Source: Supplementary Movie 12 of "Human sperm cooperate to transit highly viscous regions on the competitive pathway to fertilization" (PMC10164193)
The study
The authors use microfluidic channels to place human seminal fluid in contact with media of different viscosity, mimicking viscosity contrasts in the female reproductive tract. They film the sperm and test whether, and under what conditions, sperm swim singly or in groups, and how viscosity, membrane state, DNA integrity and relatedness bear on this.

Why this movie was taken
It follows sperm, including a sperm group, migrating between a 65 cP polyvinylpyrrolidone (PVP) medium and the original low-viscosity seminal fluid. Single panel, greyscale transmitted light; no fluorescent label is mentioned for this movie. The assays generally used raw semen, channels 100 µm high and an EVOS microscope at 20×. Whether this sample is from a frozen donor or a fresh patient is not stated, nor is which part of the frame is PVP and which is seminal fluid. The first and last frames differ in apparent magnification; the reason is not given. No clock or scale bar is visible in these frames, and frame interval and playback speed are not stated.

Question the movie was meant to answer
Does the arrangement or motion of sperm in a group change, or stay the same, when it moves between the 65 cP medium and seminal fluid?

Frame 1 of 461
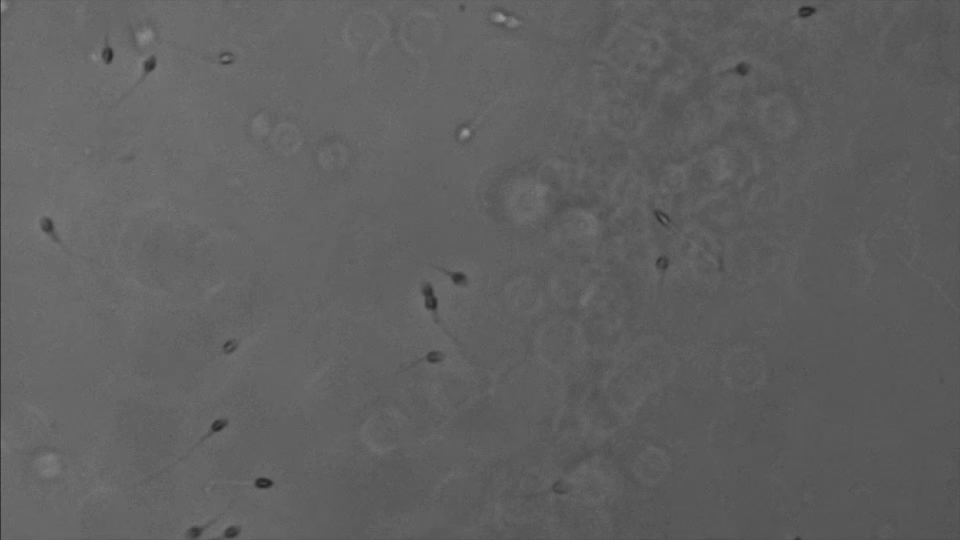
Human sperm are self-propelled cells: a flattened head holds condensed chromatin and the acrosome, a midpiece carries mitochondria, and dynein motors bend the flagellum to push the cell forward. At this scale viscous drag outweighs inertia, so the surrounding fluid shapes the beat. In other work, thicker media generally reduce beat amplitude and head yaw, and sperm close together can couple through the fluid or stick at their membranes. The experiment asks whether a group keeps its arrangement and motion when its members cross between 65 cP PVP, roughly mucus-like, and thin seminal fluid.

At the start most sperm are single, with dark oval heads, faint tails where resolved, and headings in many directions, so the population shows no shared alignment. The best candidate for a group is near the centre, where two heads touch or overlap almost end to end and two more sperm lie close by. A single frame cannot separate attachment from chance overlap at different depths, nor show which cells are swimming. Pale rings are probably cells or debris above or below focus in the deep channel. Their crowding toward one side may lie near the fluid boundary, but that is a guess; neither medium can be identified yet.

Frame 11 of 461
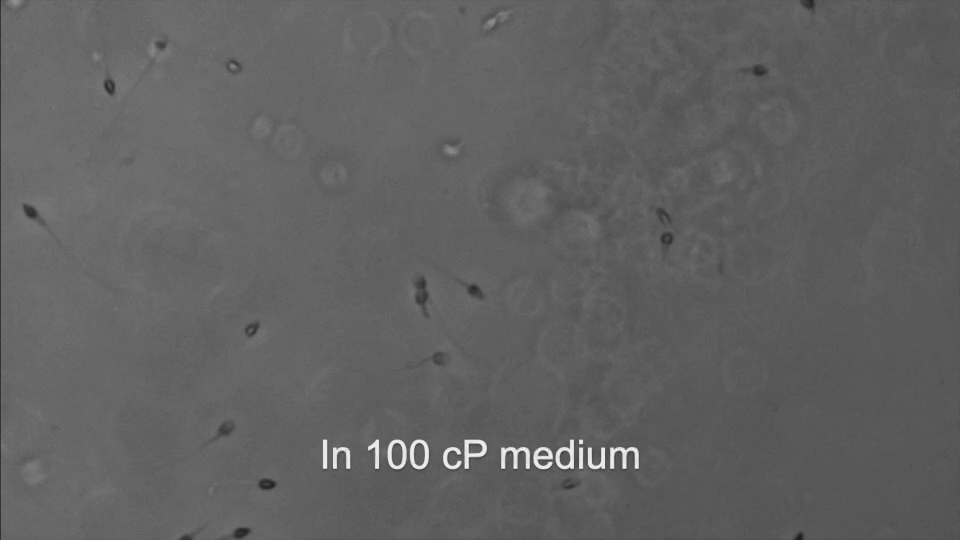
The sperm are swimming under their own power: several singles advance one to two head lengths, each head-first along its own heading, while the pale out-of-focus rings stay put, so bulk flow is not carrying them. The caption places this segment in viscous medium but says 100 cP, not the 65 cP described; the frames cannot settle which is right. Some heads alternate between broad and narrow profiles, probably from rolling as the flagellum beats.

The two touching heads near the centre shift together by about half a head length, away from the trailing tail, and stay in contact. This favours attachment over chance overlap, though the interval is short. The pair is slower than many singles, perhaps because its combined drag is larger or only one flagellum drives it well. The sperm beside it turns and swims away, so it is probably not a member, while the one below hardly advances. The population still shows no shared direction.

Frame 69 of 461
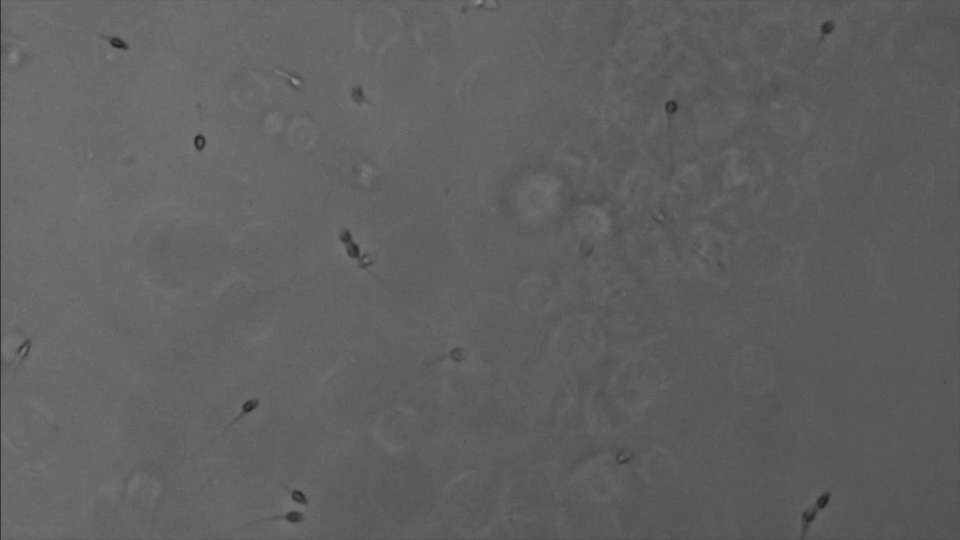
The central pair now looks mechanically joined: its two heads travel about five head lengths, tail trailing, turn together and stay in contact. Their alignment is not rigid, shifting from end to end to overlapping to a shallow V and back, which suggests a flexible head or neck contact with the cells rolling as they beat. The pair covers roughly two thirds of the distance of brisk singles and slows late.

That slowing coincides with a third sperm swimming up to it and ending beside the rear head. It may be joining, but its bright, defocused head leaves passing at another depth possible. Elsewhere, one sperm swims across a nearly stationary cell and leaves it behind, showing that overlap alone does not mean attachment.

Another candidate pair swims slowly into view at the lower edge, heads in line. The former neighbour of the central pair continues away, so it was not a member. No fluid boundary crossing is evident.

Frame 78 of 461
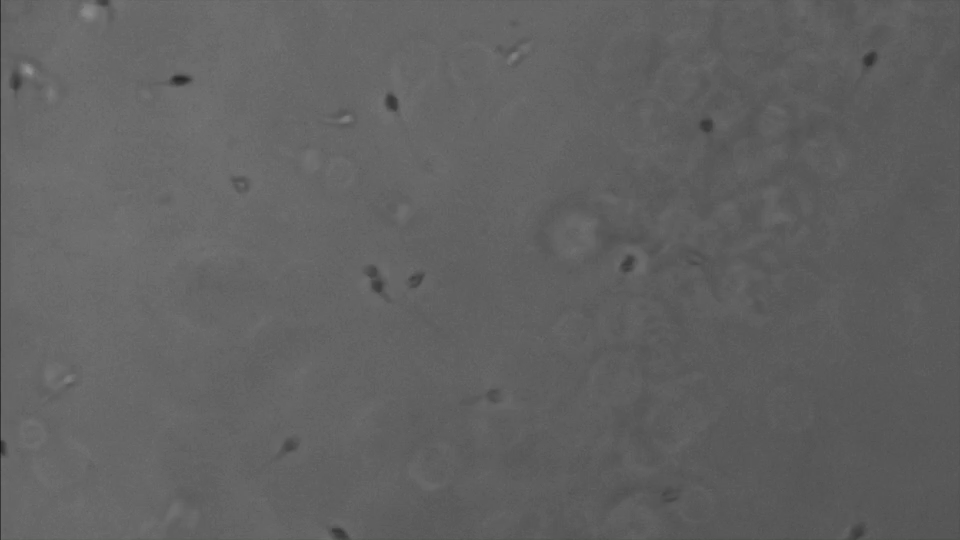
The central group is still a pair: its two heads remain in contact and advance together, while the third sperm separates rather than joining. That cell moves off along its own heading and comes into focus about two head lengths from the rear head, so the earlier possible joining was more likely a close pass, perhaps at another depth. Meeting another sperm therefore did not produce lasting attachment here, whereas the pair's contact has survived swimming, turning and this encounter.

Against the pale rings, the pair moves only about half a head length, compared with about one and a half for brisk singles; the near-uniform displacement of the scene reflects a shifted view and focus, not flow or collective swimming. The pair's slowness probably reflects extra drag or poorly coordinated flagella. The second candidate pair is now cut off at the edge, so its persistence cannot be judged. No fluid boundary crossing is evident.

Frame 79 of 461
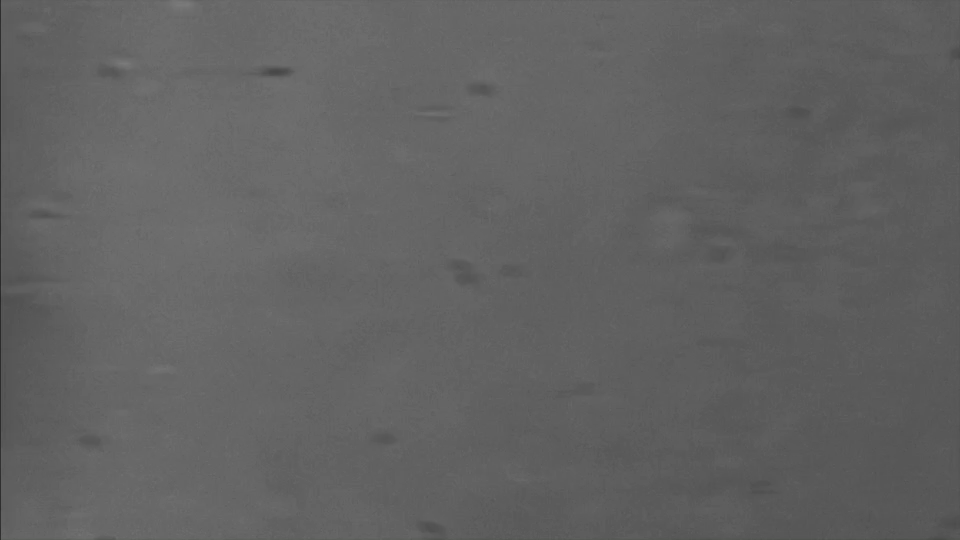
The sperm show no resolvable change in behaviour over this single frame. Swimming and stationary cells, together with the large pale ring, are all displaced by nearly the same amount, between five and six head lengths. Sperm with different headings cannot do this by beating their flagella, so the view has been moved. The stretched heads are motion blur, not fast swimming or a changed head shape.

Within that shift, the central pair stays together: its two heads remain distinct, touching and in the same offset arrangement. The third sperm is still separate, and the slightly wider gap to it is too close to the blur to measure, though it fits the earlier reading of a passing cell. The sperm appearing along one edge were brought in by the moved view, so they are not evidence of migration or recruitment. The operator is probably following the pair, but no boundary crossing is visible, and the pair's response to a viscosity change remains untested.

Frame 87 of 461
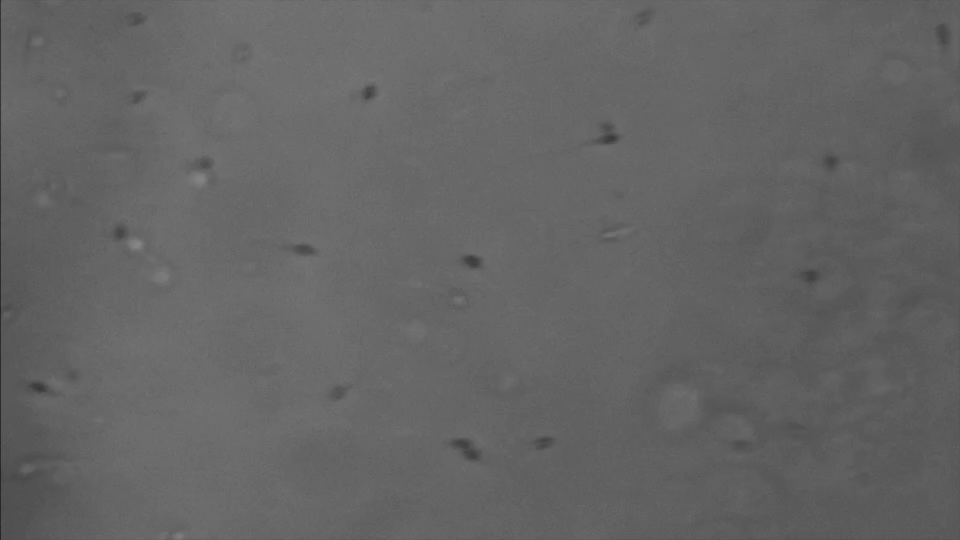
The central pair stays joined as the view and focus are moved again. Measured against the large pale ring, its two heads advance only about half a head length, still touching and offset. When focus briefly sharpens, a tail extends behind them, opposite to their drift, consistent with active swimming. The third sperm moves the other way, widening the gap from roughly two to more than four head lengths, which confirms that it was passing.

The moved view brings in two close heads that could be a second pair. One lies against the other, but only one tail is resolved, so their headings cannot be compared, and they are in view too briefly to show whether they move together. Attachment is possible, not shown. Nearby singles keep separate headings, and some heads change profile, probably through rolling or focus.

The mottled area around the ring may hold debris or mixed fluid near an interface, but that is a guess. Neither the pair nor this candidate visibly crosses a boundary, so the viscosity test has yet to occur on screen.

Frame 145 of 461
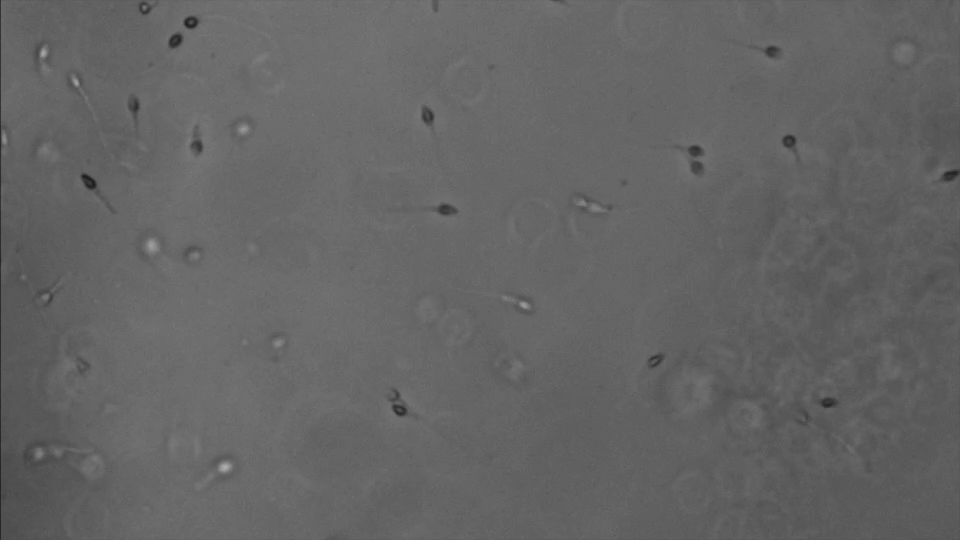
The central pair swims as a joined unit. Once the view settles, it advances nearly five head lengths with its tail trailing. It bends its course gradually while its heads go from nearly in line to partly overlapping, always in contact. The sperm that passed it continues the opposite way, covering about half as much distance again, so the pair still trails a brisk single.

The second candidate starts as two sperm whose tails lie almost at right angles, so they may simply have met with crossing courses. They then line up and travel about five head lengths side by side toward the mottled area, their heads opening into a V, eclipsing each other and finally lying side by side with a small gap. Shared travel makes a loose contact plausible, but two neighbours swimming in parallel, or coupled only through the fluid, would look much the same.

The pairs head in different directions, arguing against a shared flow or cue. Neither crosses an identifiable boundary, so these changes of arrangement are a baseline without a visible viscosity change.

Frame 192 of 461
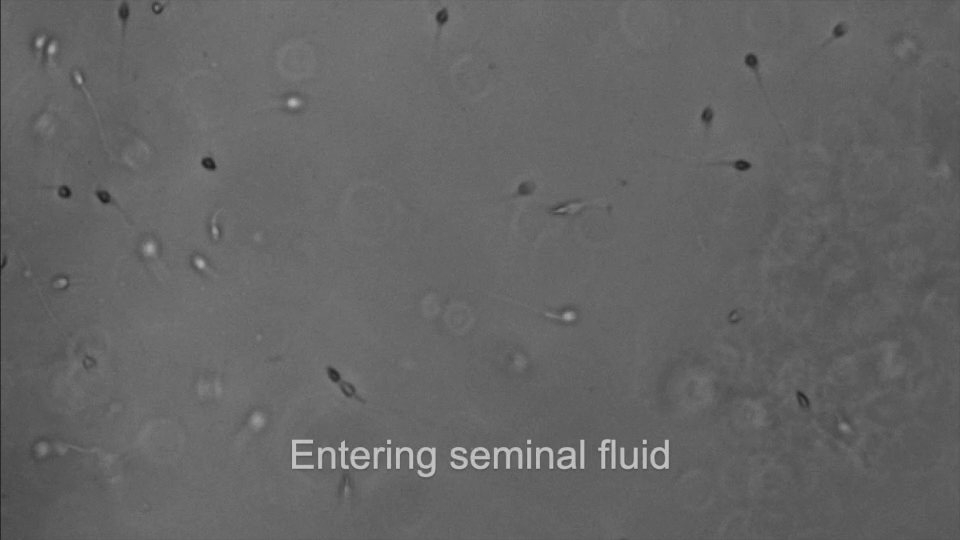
The central pair stays joined as the caption announces its entry into seminal fluid. It advances three to four head lengths with its tail trailing, roughly two thirds as far as a brisk single. Its heads go from overlapping at an angle to end to end, and the whole unit then turns without opening a gap. A flexible contact, rolling cells and uneven flagellar thrust would probably explain this. Because similar rearrangements occurred before, they cannot yet be credited to lower viscosity. Its final step is small, but every other swimmer also stops then, so it is not a pair-specific slowdown.

The second candidate pair comes apart before the caption appears: its heads swing across each other, the two tails cross, and the cells leave on nearly perpendicular headings until more than three head lengths separate them. Theirs was a weak or temporary contact, or only neighbours sharing a course, and its end needed no announced change of fluid.

No sharp interface is visible, so the crossing rests on the caption; mixing may make the viscosity change gradual.

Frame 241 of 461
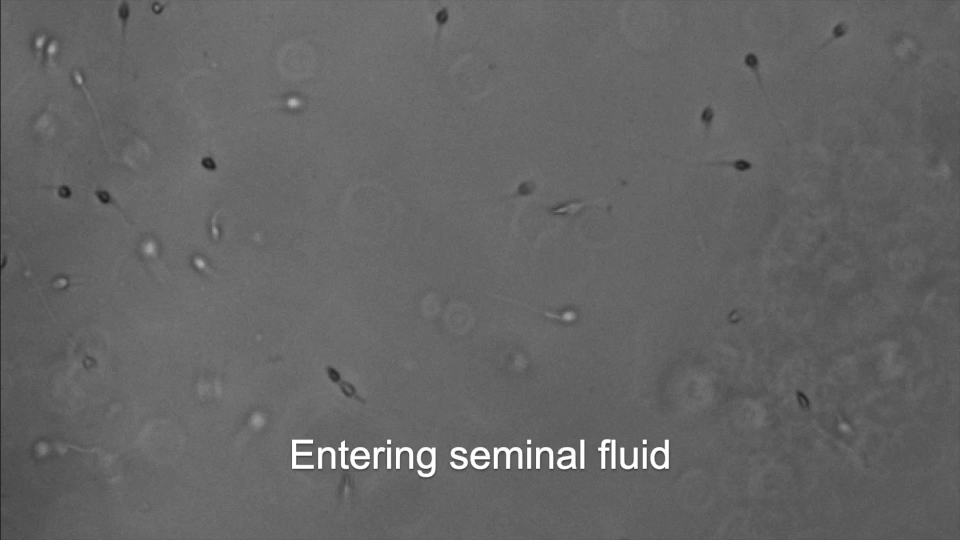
The sperm show no change over this interval, and the stillness almost certainly comes from a held image rather than from the cells. Every head, including those of brisk swimmers, keeps its position, heading and focus, and visible tails keep the same bends. Live flagella would not all stop in the same phase of their beat at once, and even immotile cells usually drift or jiggle slightly. A sudden loss of motility on meeting seminal fluid is therefore not a sensible reading.

The hold probably also began just before the last note, explaining why the pair and the other swimmers all barely moved in its final step.

The central pair remains end to end and in contact, but this adds no evidence that the attachment lasts, because little or no biological time may have passed. Its response to thinner fluid can be judged only once swimming resumes.

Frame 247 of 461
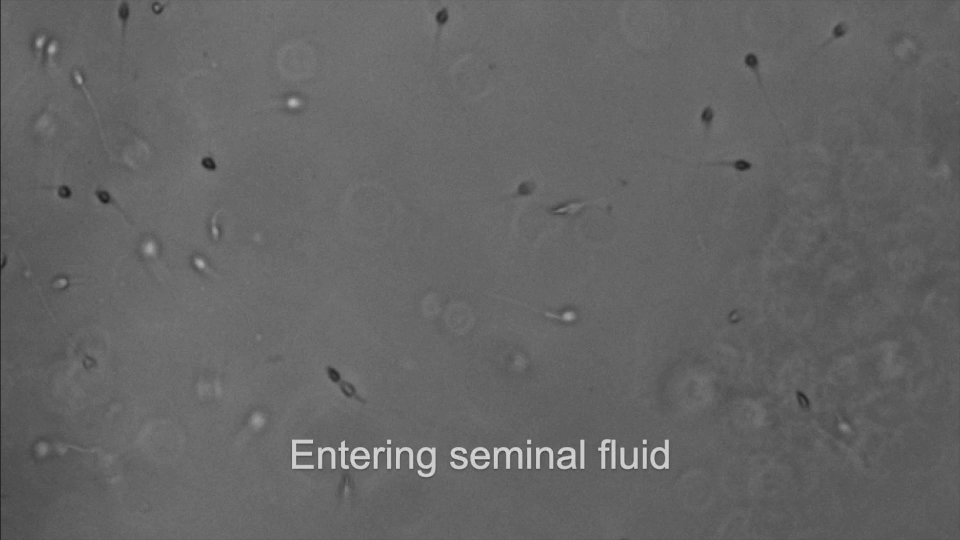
The sperm show no change here: every head and visible tail, from brisk swimmers to immotile cells, keeps the same position, focus and bend, while only the caption begins to fade. This supports the earlier reading of a held image, because live flagella would not stay locked in one phase of their beat across the whole population.

The central pair is still end to end and touching, but the hold adds nothing about how durable that contact is or how the two cells respond to thinner fluid. The fading caption suggests that the hold is about to end. When swimming resumes, the useful tests will be whether the heads stay in contact and whether the pair's speed and turning change relative to nearby singles.

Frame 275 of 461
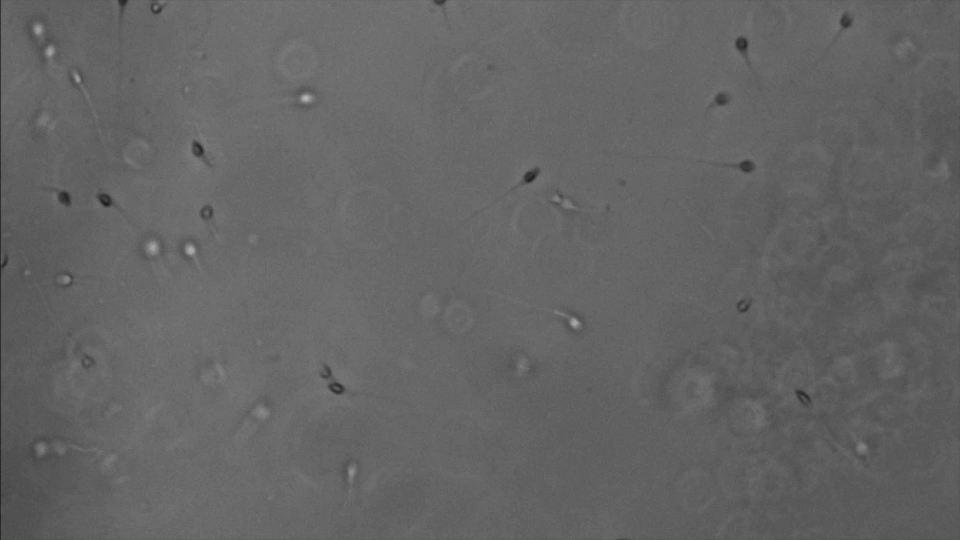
The sperm resume swimming after the held image, and the central pair remains joined. Its heads stay about the same distance apart as they advance roughly half a head length, with a tail trailing behind the rear cell. Their alignment bends from straight end to end into an offset angle, while the front head becomes narrower and fainter. The two cells are probably rolling and tilting around a flexible contact, though focus also affects the apparent head shape.

Brisk singles cover about one head length along different headings, so the pair's relative slowness resembles its earlier behaviour. Contact has therefore survived this first movement after the announced entry into seminal fluid, but the swimming stretch is too short to reveal a change in speed or turning.

Elsewhere, two adjacent heads nearly double their separation, again showing that closeness alone does not establish attachment. No sharp fluid boundary is visible, so the local viscosity around the pair remains uncertain.

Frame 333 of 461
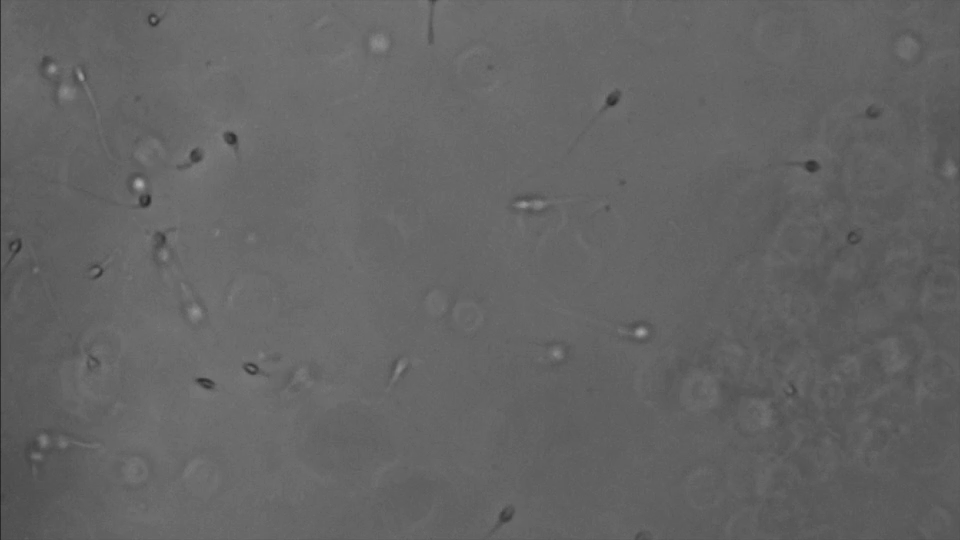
The central pair, which has stayed joined through every earlier turn, now comes apart. Its heads first swing side by side, then stretch end to end, the rear head resting against the neck or midpiece of the front cell. The front cell then slides ahead: head spacing grows from just over one head length to about three, mostly in the middle of the interval, and then holds. Both cells keep swimming the same way, each with its own tail, and the leader covers about as much ground as a brisk single. Unequal thrust probably drew the faster cell out of a weak contact. An out-of-focus sperm lies beside the leader as the gap opens, but probably at another depth.

Separation after the announced entry fits thinner fluid; in simulations, head yaw and pulling strokes in watery medium work against sperm clustering (PMC6197292). It does not prove it, since the other close pair also split before the caption and no boundary is visible.

A different pair, with bright, defocused heads, stays joined. It creeps about two head lengths while its axis swings to and fro.

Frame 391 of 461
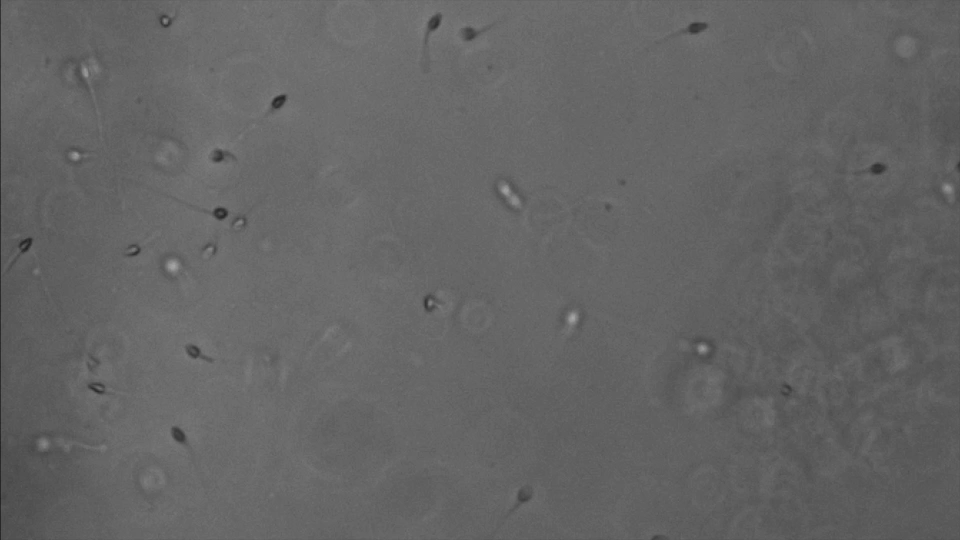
The two sperm of the former central pair keep parting, which shows that no bond or tether still joins them. Their heads go from about three to more than six head lengths apart while both swim the same way. The leader covers nearly seven head lengths and the follower about four. The joined pair's earlier pace lay between these two, as expected if a faster and a slower cell had been sharing one load; release probably let the faster one go.

The bright-headed pair stays joined but makes little headway. Its net advance is under two head lengths, against five to six or more for brisk singles, because the unit rocks: its axis swings one way through about 90° and back, tail following, with the heads close to in line and in contact throughout. It rocked through a similar angle at a similar rhythm before the caption, so this is its usual way of swimming rather than a visible response to thinner fluid. Two flagella pushing out of step around a shared contact would probably do it. No boundary is visible.

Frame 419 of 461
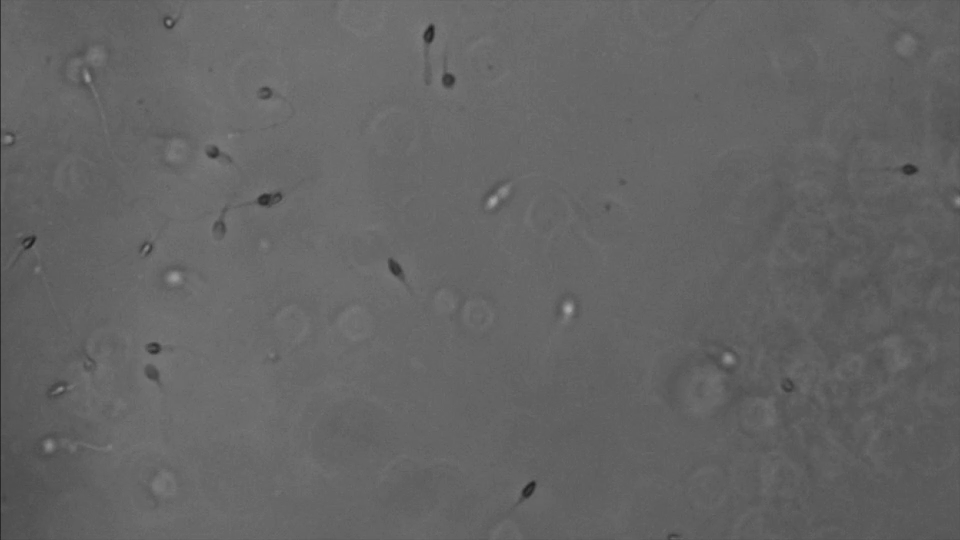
The bright-headed pair stays joined and swings rather than progresses. Its axis turns through about 100°, tail following, while its centre moves less than one head length; brisk singles cover three to four or more. This is the return stroke of its earlier swing, not a new sustained turn, and the turn has already stopped by the end. A nearby single also turns sharply, so turning is not unique to pairs.

The former central pair's members stay about six head lengths apart, now at similar speeds. Another sperm swims up to the follower, closing from about five head lengths to one and a half.

A second association appears: a dark sperm advances nearly three head lengths toward a paler head ahead, until the heads overlap. The paler cell's tail points forward, so it seems to travel tail-first, which sperm rarely do. It already does so while a gap remains, and a third cell, its tail across the dark cell's tail, also drifts tail-first in much the same direction. Slow drift of fluid at their depth, or entangled tails, is therefore a likelier cause than pushing. No fluid boundary is visible.

